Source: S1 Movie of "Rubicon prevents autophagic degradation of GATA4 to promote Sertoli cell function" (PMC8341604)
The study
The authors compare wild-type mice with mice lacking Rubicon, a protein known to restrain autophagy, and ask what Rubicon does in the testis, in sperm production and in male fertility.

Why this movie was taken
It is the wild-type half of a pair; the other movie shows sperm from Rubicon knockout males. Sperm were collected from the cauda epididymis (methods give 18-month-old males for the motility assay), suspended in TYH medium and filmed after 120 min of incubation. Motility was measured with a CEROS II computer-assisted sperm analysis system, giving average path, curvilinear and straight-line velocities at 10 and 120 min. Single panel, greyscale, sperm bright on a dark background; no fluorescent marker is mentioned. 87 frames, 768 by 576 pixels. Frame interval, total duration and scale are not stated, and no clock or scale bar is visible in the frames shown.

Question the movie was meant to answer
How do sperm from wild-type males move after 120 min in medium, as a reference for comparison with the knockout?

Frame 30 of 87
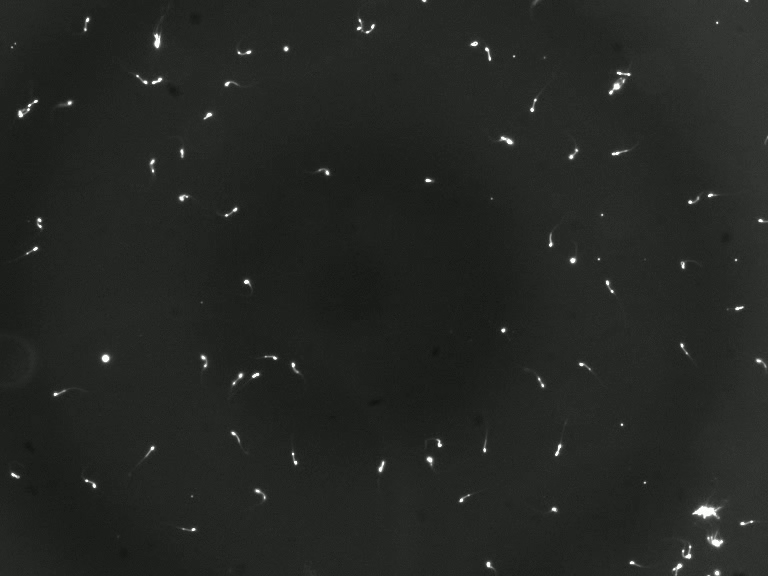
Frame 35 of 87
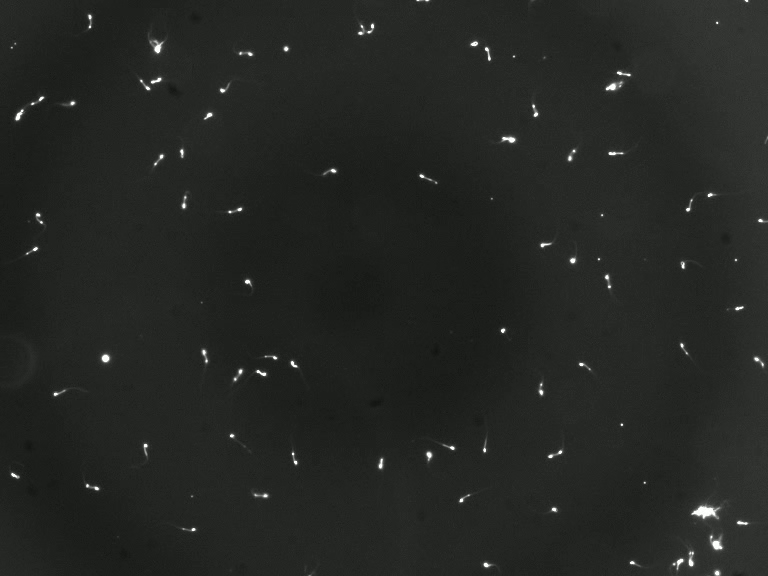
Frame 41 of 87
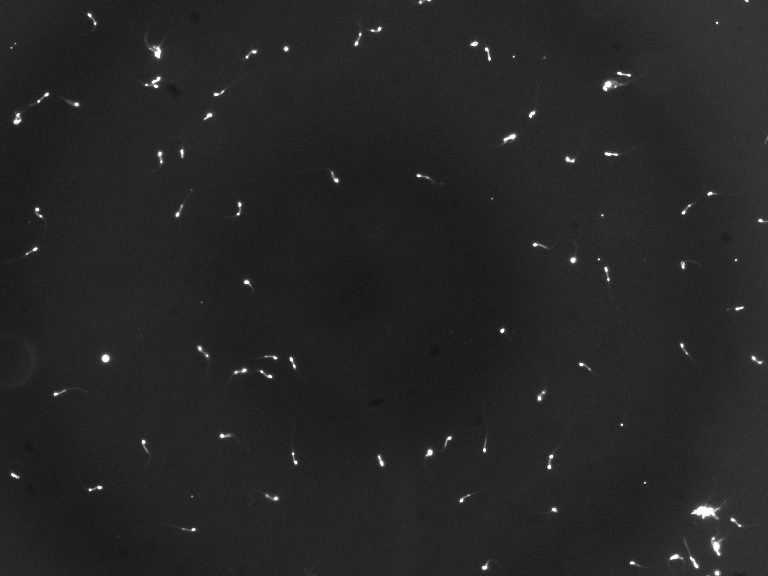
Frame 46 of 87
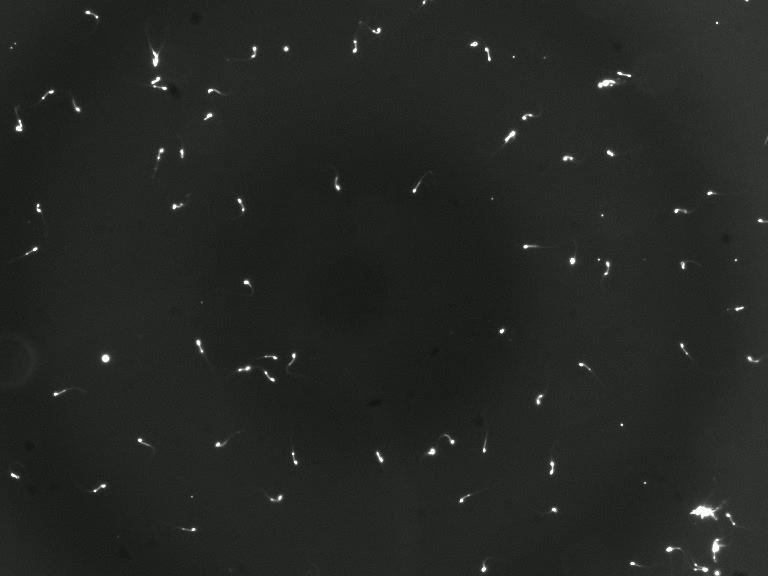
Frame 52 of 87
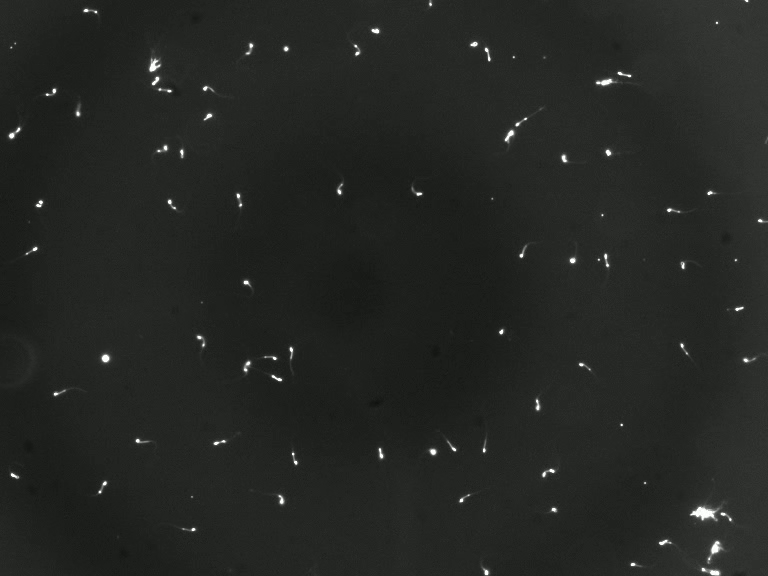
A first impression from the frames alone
Sperm with a second bright spot fold at the midpiece; sperm without one seem to swim with smooth whole-tail curves. Seen: at least four or five motile cells in the close-up carry a bright spot behind the head and repeatedly close into hooks or Cs. Two motile neighbours without an obvious second spot never fold this way. One arcs smoothly with a diffuse, comet-like tail. The other sweeps its whole tail slowly from side to side. Inference: whatever scatters at the second spot, perhaps a retained cytoplasmic droplet or an altered midpiece end, may go with, or cause, the midpiece-dominated beat. If so, the deep folds may not all be hyperactivation, and part of the wild-type reference would reflect sperm maturation or age. Focus depth or roll angle could hide the spot and also change the apparent beat, and only a few cells are compared.

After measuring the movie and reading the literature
Sperm droplets do not clearly decide tail folding
In one movie of normal mouse sperm, 15 of 32 moving cells carry a clear bead behind the head, probably an ordinary leftover droplet, and 4 of the 10 cells without one still bend sharply, so the bead is not needed for folding.

The first reader saw folding sperm with a second bright spot and two smooth-swimming neighbours without one. The bead is real. The rule about folding does not hold, although a weak tendency is not fully excluded. No droplet marker, blind scoring, or young males are available, and each genotype is one field.

The file loops; frames 30-71 are one cycle of 42 frames. Among 32 motile wild-type sperm, 15 carry a clear spot about 9 px behind the head, 10 none and 7 are intermediate. The score is stable within cells (rho 0.95) and 5 of 16 motionless sperm have it. It behaves as a structure rather than a glint made by bending.

The paper's S1D Fig shows a swelling on the midpiece of both wild-type sperm pictured, at a distance that fits if the scale is near 2 um per pixel (inferred). Droplets are reported there on about 60-70% of mouse epididymal sperm. An ordinary cytoplasmic droplet is the best reading, unproved.

Does the bead go with folding? Of the reader's two spotless cells, one beats smoothly and the other hooks repeatedly. Across the field, 4 of 10 spotless cells turn past 45 degrees, against 13 of 15 spotted cells. That count favours the reader, as does one proximal-bend measure (34 v 27.5 degrees, p=0.043). But a bright bead can drag a traced midline. When brightness was capped so it could not, the counts became 8 of 15 v 4 of 10, and proximal bend 30.5 v 31.6 degrees, p=0.85. Against this explanation, motionless spotted cells show no larger apparent bend, and capping could blunt real bends too. Seven of 10 spotless cells stay below the spotted median turn in both traces. Path speed is equal (p=0.72). In the knockout only one motile cell lacks the spot, so the link cannot be tested there.

What is seen: a stable bead, and some sharp bends without it. What is inferred: that it is a droplet. Untested: whether droplets alter the beat, and any role of age or maturation.

The source paper's sperm figures (Fig 1, S1) plot population velocities and show droplets without comment. The nearest known paper gives droplet frequency and position in mouse epididymal sperm; strong droplet-bend links are published in mutants, and a droplet-motility link in boar. What remains here is a small, mostly null comparison in 25 cells. The finding is ordinary.

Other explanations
1. Droplet or altered midpiece end concentrates the bend (reader). For: 13/15 v 4/10 past 45 deg; rho 0.39-0.41; p=0.043 on one measure. Against: 8/15 v 4/10 and p=0.85 with the bead capped; no trend in knockout (weak test). About 15% for a modest real effect; under 5% for a deciding one. Cause untested.
2. Tracing bias: the bright bead pulls the traced midline. For: the trend is proximal only and vanishes on capping. Against: immotile spotted cells show no larger proximal bend than immotile spotless ones (4-15 v 9-36 deg), so there is no static offset. About 55% as the main source of the weak trend.
3. Focus or roll hides the spot. For: continuum of intermediate scores (0.07-0.19); cell 15 may be defocused. Against: rho 0.95 between halves, similar head brightness. About 10% for the main classes; the record is too short to exclude it for intermediates.
4. Hairpin tail. Against: dim tail extends beyond the spot. About 5%.

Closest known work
Nearest: PMC3796460 (opened, passages): mouse epididymal droplets, mostly on the midpiece or its junction with the principal piece, 30-45% of sperm without them; says droplet-free sperm cannot develop motility. Same: position and frequency. Differs: no bend measure; here 10 of 32 motile cells have no visible spot, possibly shed during 120 min. Left as new: only a per-cell droplet-v-bend comparison in normal mouse sperm, with a null or at best weak result.
PMC9759538 (opened): boar single-cell CASA, droplet-bearing sperm less often fast and linear. Differs: species, ejaculate, no flagellar bend.
PMC9941515 (opened): Odf4 mutant, large droplet, hairpin and immotile midpiece; straightens after detergent removes the droplet. Differs: mutant.
PMC10444883 (opened): Sypl1 mutant, empty droplet with bent neck or midpiece; reviews droplet migration to the annulus. Differs: mutant, fixed angulation.
PMC12218091 (opened in part): WT mouse flagella flexible in all segments; no droplet test in the passages read.

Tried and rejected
First tracer failed on every cell; fixed in checks, checked by overlay. Scripts in checks crashed; rerun in 13 and 32. Straightness index missed visible folds. Beat frequency did not differ (p=0.36). Within-cell link between bend and spot brightness: medians 0.07 and -0.07. WT v knockout clear-to-none 15:10 v 7:1, p=0.22. Earlier statement that cell 14 ties for the deepest swing holds for one measure only; in checks several spotted cells exceed it on proximal bend. Capped-brightness test added in a check.

